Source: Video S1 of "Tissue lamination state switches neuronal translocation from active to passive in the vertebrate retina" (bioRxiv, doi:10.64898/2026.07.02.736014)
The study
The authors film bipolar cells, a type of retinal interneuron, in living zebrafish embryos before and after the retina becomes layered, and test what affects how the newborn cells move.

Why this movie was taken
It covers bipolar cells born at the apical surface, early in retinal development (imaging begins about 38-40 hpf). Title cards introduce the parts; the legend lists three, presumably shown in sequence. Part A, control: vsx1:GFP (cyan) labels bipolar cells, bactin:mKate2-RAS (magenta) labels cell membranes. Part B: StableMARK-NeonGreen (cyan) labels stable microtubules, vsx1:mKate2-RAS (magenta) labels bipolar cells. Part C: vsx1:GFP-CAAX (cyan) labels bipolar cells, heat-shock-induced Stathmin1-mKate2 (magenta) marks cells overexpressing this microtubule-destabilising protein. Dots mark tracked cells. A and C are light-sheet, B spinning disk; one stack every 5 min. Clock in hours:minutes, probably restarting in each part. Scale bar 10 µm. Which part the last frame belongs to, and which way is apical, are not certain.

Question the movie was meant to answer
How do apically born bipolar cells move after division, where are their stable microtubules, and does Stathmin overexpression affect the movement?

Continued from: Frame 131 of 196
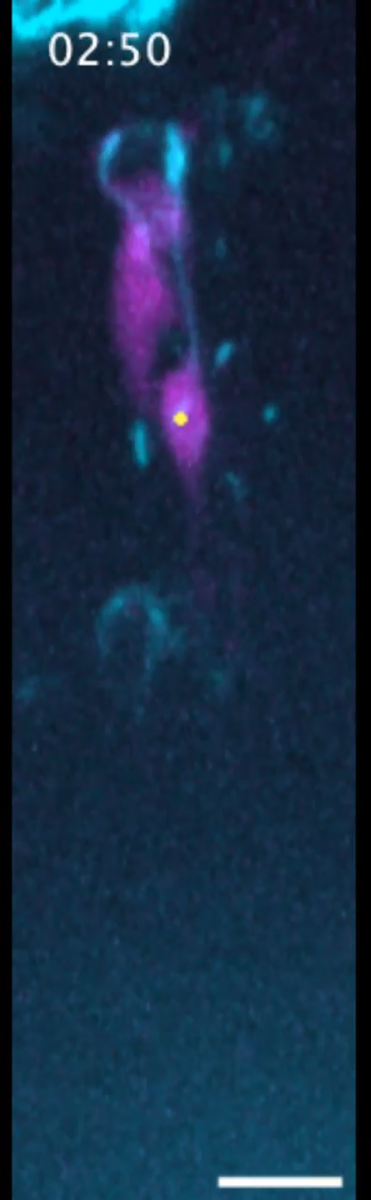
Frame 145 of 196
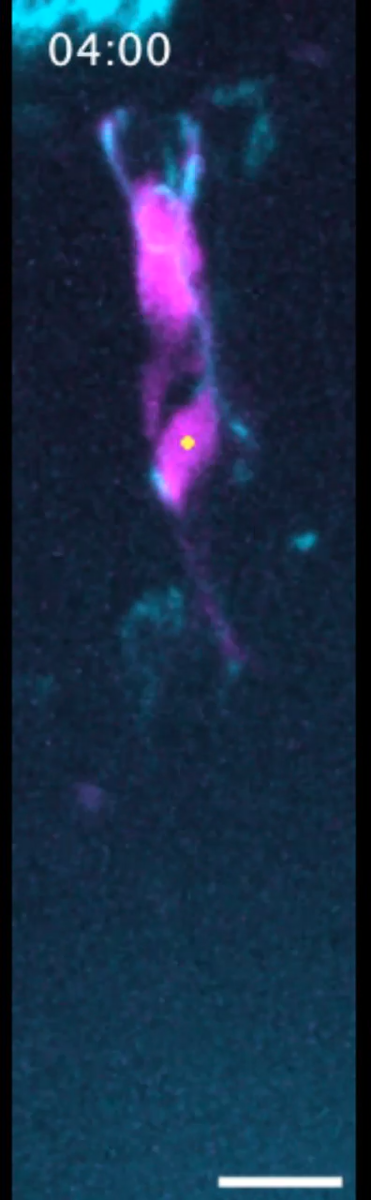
The bipolar-lineage cell makes its largest basal advance so far, then gives most of it back. The soma moves about 6 µm deeper between 02:50 and 03:10, then slips apically by about 4 µm, half of it within 5 min and the rest by 04:00, so it ends only about 2 µm deeper. The apical ends of the bundles do not retreat together with it, so drift is unlikely, and the slip echoes the reversal in Part A. The StableMARK line spans the apical process throughout, so loss of stable microtubules there does not explain the slip; motor activity, actomyosin contraction or crowding could.

The basal process extends most clearly as the soma advances and stays in place as it retreats, reaching about 12 µm below it with a slightly broadened tip, perhaps exploratory. Brighter vsx1:mKate2-RAS also makes it easier to see. It carries little StableMARK, so stable microtubules remain biased to the apical side. A separate StableMARK rod comes to touch the soma's basal flank, but may belong to a neighbour.

The more apical vsx1 cell makes no lasting basal progress, despite a StableMARK bundle leading into its apical end, and a thin basal tail becomes visible.

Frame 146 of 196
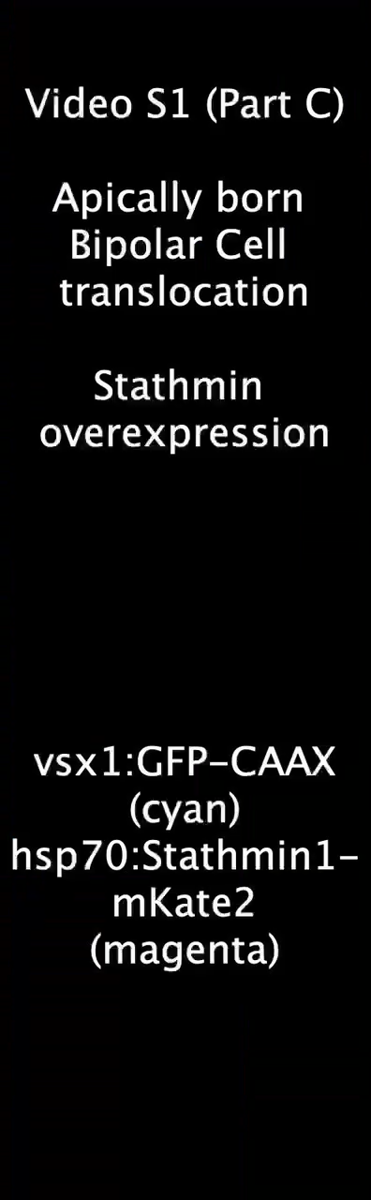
Part B ends at 04:00 with the tracked bipolar-lineage cell partway through translocation, its stable microtubules still running through the apical process after its soma has slipped back by about 4 µm. The bundles are in the right place to push the soma basally, but their presence does not show that they do so.

This title card opens Part C, the functional test, and shows no tissue. Stathmin1 binds tubulin dimers and promotes microtubule disassembly, so if microtubules drive basal movement, overexpressing cells should move less far, more slowly or less persistently than the sisters in Part A. Normal movement would point to crowding or actomyosin, unless long-lived microtubules resist Stathmin1.

Stathmin1-mKate2 reports the protein's presence, not microtubule loss, which goes unlabelled here. The heat-shock promoter is not lineage-specific, so a cell-autonomous effect requires signal within the vsx1:GFP-CAAX cell itself. Excess Stathmin1 can also disturb the spindle, so altered division could confound altered movement.

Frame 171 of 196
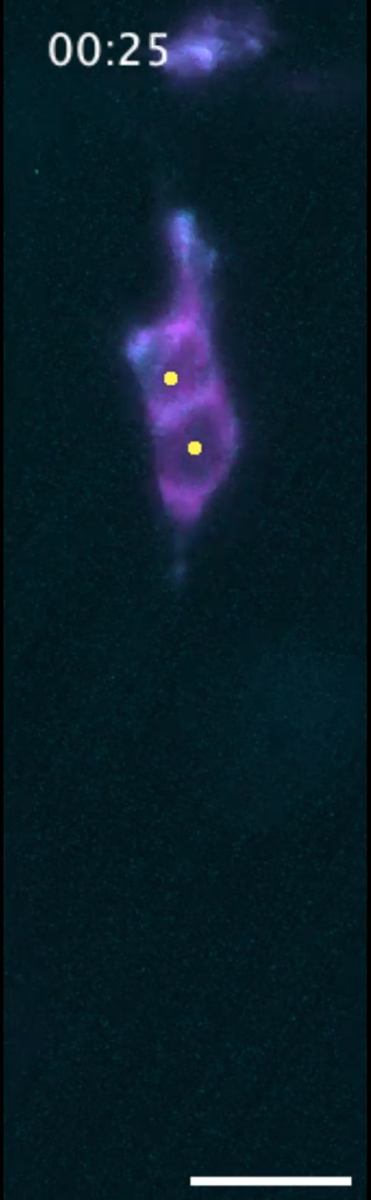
Despite Stathmin1, a bipolar-lineage cell divides and its daughters move basally without obvious impairment so far. At 00:05 the sisters form a dumbbell with a deep cleft, probably late cytokinesis, so Stathmin1 did not abolish spindle function here. By 00:25 their centres lie about 9 and 12 µm deeper, averaging roughly 0.5 µm/min, at least as fast as the early sisters in Part A. Basal orientation is inferred from where division occurred.

The side-by-side sisters become stacked along the apicobasal axis, and Stathmin1-mKate2 is visible in both, fainter in the nuclei. GFP-CAAX reveals an apical process reaching back to about the level of division, a thin basal tail and a lateral bulge. The pair has therefore re-elongated and polarised.

This weakens the idea that Stathmin-sensitive microtubules are essential for early translocation, leaving crowding or actomyosin as candidates. However, microtubule loss is not shown, stable bundles may resist Stathmin1, and this is one pair.

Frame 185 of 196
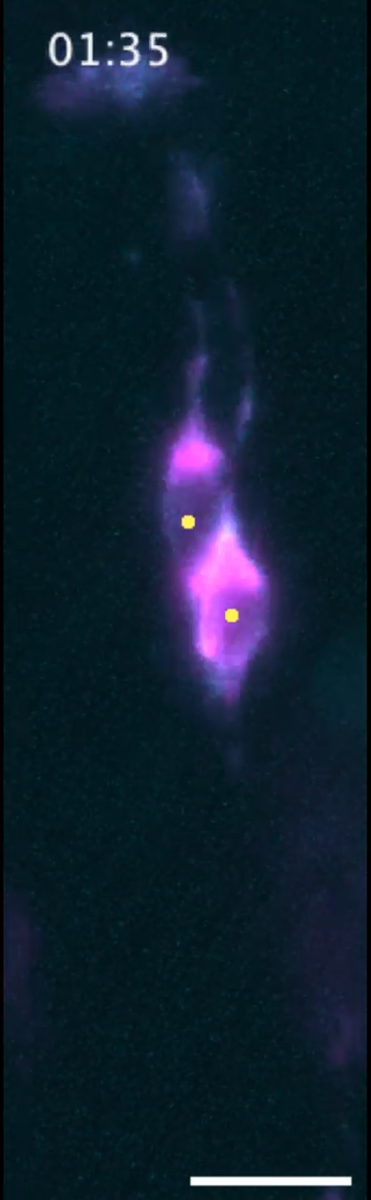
The Stathmin1-overexpressing sisters still translocate basally, but a large early reversal breaks their persistence. They advance about 8 and 11 µm to a peak at 00:45, slip back together by about 6 and 8 µm by 01:00, then regain this by 01:35, ending roughly 9-10 µm deeper than at 00:25. The bright structure just beyond the apical surface does not move with them during the slip, which argues against drift.

Each sister probably keeps its own apical process: two thin GFP-CAAX strands now run toward the apical side. A basal process reaches about 8 µm at 00:35, then is seen only intermittently, perhaps exploring or leaving focus. Stathmin1-mKate2 is fainter in the nuclei and often forms a bright cap apical to them, sometimes a basal one too. It is no brighter than in the dividing pair, so no rise in dose can be inferred.

At 01:35 the pair lies on average about 20 µm below where it was born, no deeper than at 00:45, against about 28 µm in Part A, where the pair slipped by no more than about 2 µm in this period. Reduced persistence is what weakened microtubules would predict, although one pair cannot separate it from normal variation. The renewed advance shows that some drive remains, from surviving microtubules, crowding or actomyosin.

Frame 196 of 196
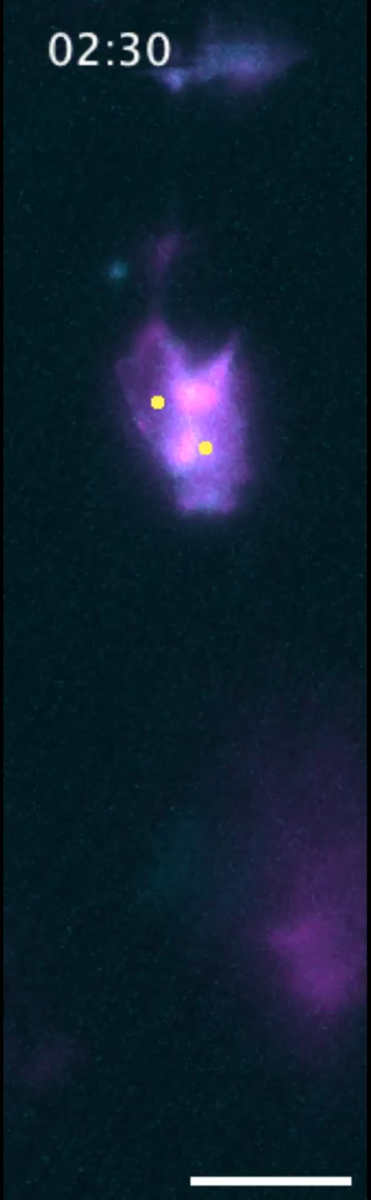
The Stathmin1-overexpressing sisters lose almost half of their basal progress, returning toward the apical side in an oscillating pattern. Both slip back about 5 µm by 01:45, recover most of it by 01:55, roughly hold to 02:05, then retreat in steps to end net about 7 and 10 µm more apical, on average about 12 µm below where they were born. The bright structure beyond the apical surface shifts only about 1 µm, so drift explains little.

The cells finish side by side and compact, with shorter apical extensions and no clear basal process, as though contracting or being displaced by neighbours; part of one apical strand persists.

The control pair also returned, but only after 02:30, when it was about 30 µm from its birth position; the Stathmin1 pair never passed about 21 µm. Its net displacement by 02:30 is about a fifth of the distance it travelled along the apicobasal axis, against more than half in Part A. Stathmin1 thus does not abolish basal movement, but this pair moves less far and less persistently, which fits a microtubule contribution to directed movement. The to-and-fro that remains could come from crowding, actomyosin or surviving microtubules. It is one pair, and microtubule loss remains unverified.

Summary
Bipolar cells born at the apical surface of the retinal neuroepithelium carry their somata inward, but their movement here was bidirectional. In the control, a rounded vsx1-expressing precursor divided by 00:05. Its daughters moved basally in bursts and pauses to about 30-34 µm deep by 01:25-01:40, fluctuated there, then returned to about 20-23 µm by 02:30-03:00. A strand to the apical surface suggested retained attachment, although another vsx1 cell overlapped it.

In Part B, one bipolar-lineage cell crept basally over 04:00, with slips of about 2.5 µm near 01:35 and 4 µm after 03:10. StableMARK ran along its apical process into the soma through advance, pause and slip, while its basal process carried little.

In Part C, Stathmin1-expressing sisters divided by 00:05 and moved about 20 µm from their birth position by 00:45, at first faster than the control. They then slipped back about 7 µm, regained it by 01:35, and ended about 12 µm from birth at 02:30.

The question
The movie answers partly. Apically born sisters move basally after division, unevenly, and later return partway; this is clear for the control pair (frames 21-57). Stable microtubules are enriched in the apical process, visibly from about 00:30, before most of the soma's advance, and through 04:00 in Part B (frames 83-145), though this cell's birth was not shown. Stathmin1 overexpression did not block division or early basal movement, but its pair moved less far and less persistently (frames 167-196): over the first hour of tracking, net displacement was about half of the path along the apicobasal axis, against about 0.84 in the control. In the authors' Video S3, an apically born pair without Stathmin1, in a Stathmin1-expressing retina, moved almost straight basally for 90 min (about 0.95). This fits a cell-intrinsic microtubule contribution to directed movement. However, each part follows one cell or pair, microtubule loss was not shown, and crowding, actomyosin or surviving microtubules may supply the remaining movement.

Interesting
1. The Stathmin1 pair turned back twice from nearly the same depth, about 20 µm below its birth position (00:45 and 01:35), whereas the control reached about 30 µm, just above a membrane-rich zone that stayed in place. Strong microtubules may be needed to hold somata against resistance from deeper cells, and the forming inner plexiform layer may stop the control. Confidence is low, with two pairs. Test: track many pairs at graded Stathmin1 doses, and in retinas lacking amacrine or ganglion cells.

2. Sisters travelled as loose pairs, usually about 3-5 µm apart in the control and 4-9 µm with Stathmin1, sometimes stepping together and sometimes in turn; the large Stathmin1 slip was shared. Their proximity is clear; active coupling is a guess, since shared birthplace and crowding could suffice. Test: ablate one sister, or compare sisters with unrelated neighbours at matched depth.

3. In Part B, a second vsx1 cell seemed to receive a StableMARK bundle apically yet made no lasting basal progress, and the tracked soma slipped back twice with its own bundle intact. Stable microtubules may permit or bias basal movement rather than set soma speed from moment to moment. Confidence is moderate to low, because the second bundle's owner is uncertain. Test: express StableMARK only in single vsx1 cells, and sever the apical or basal process by laser.

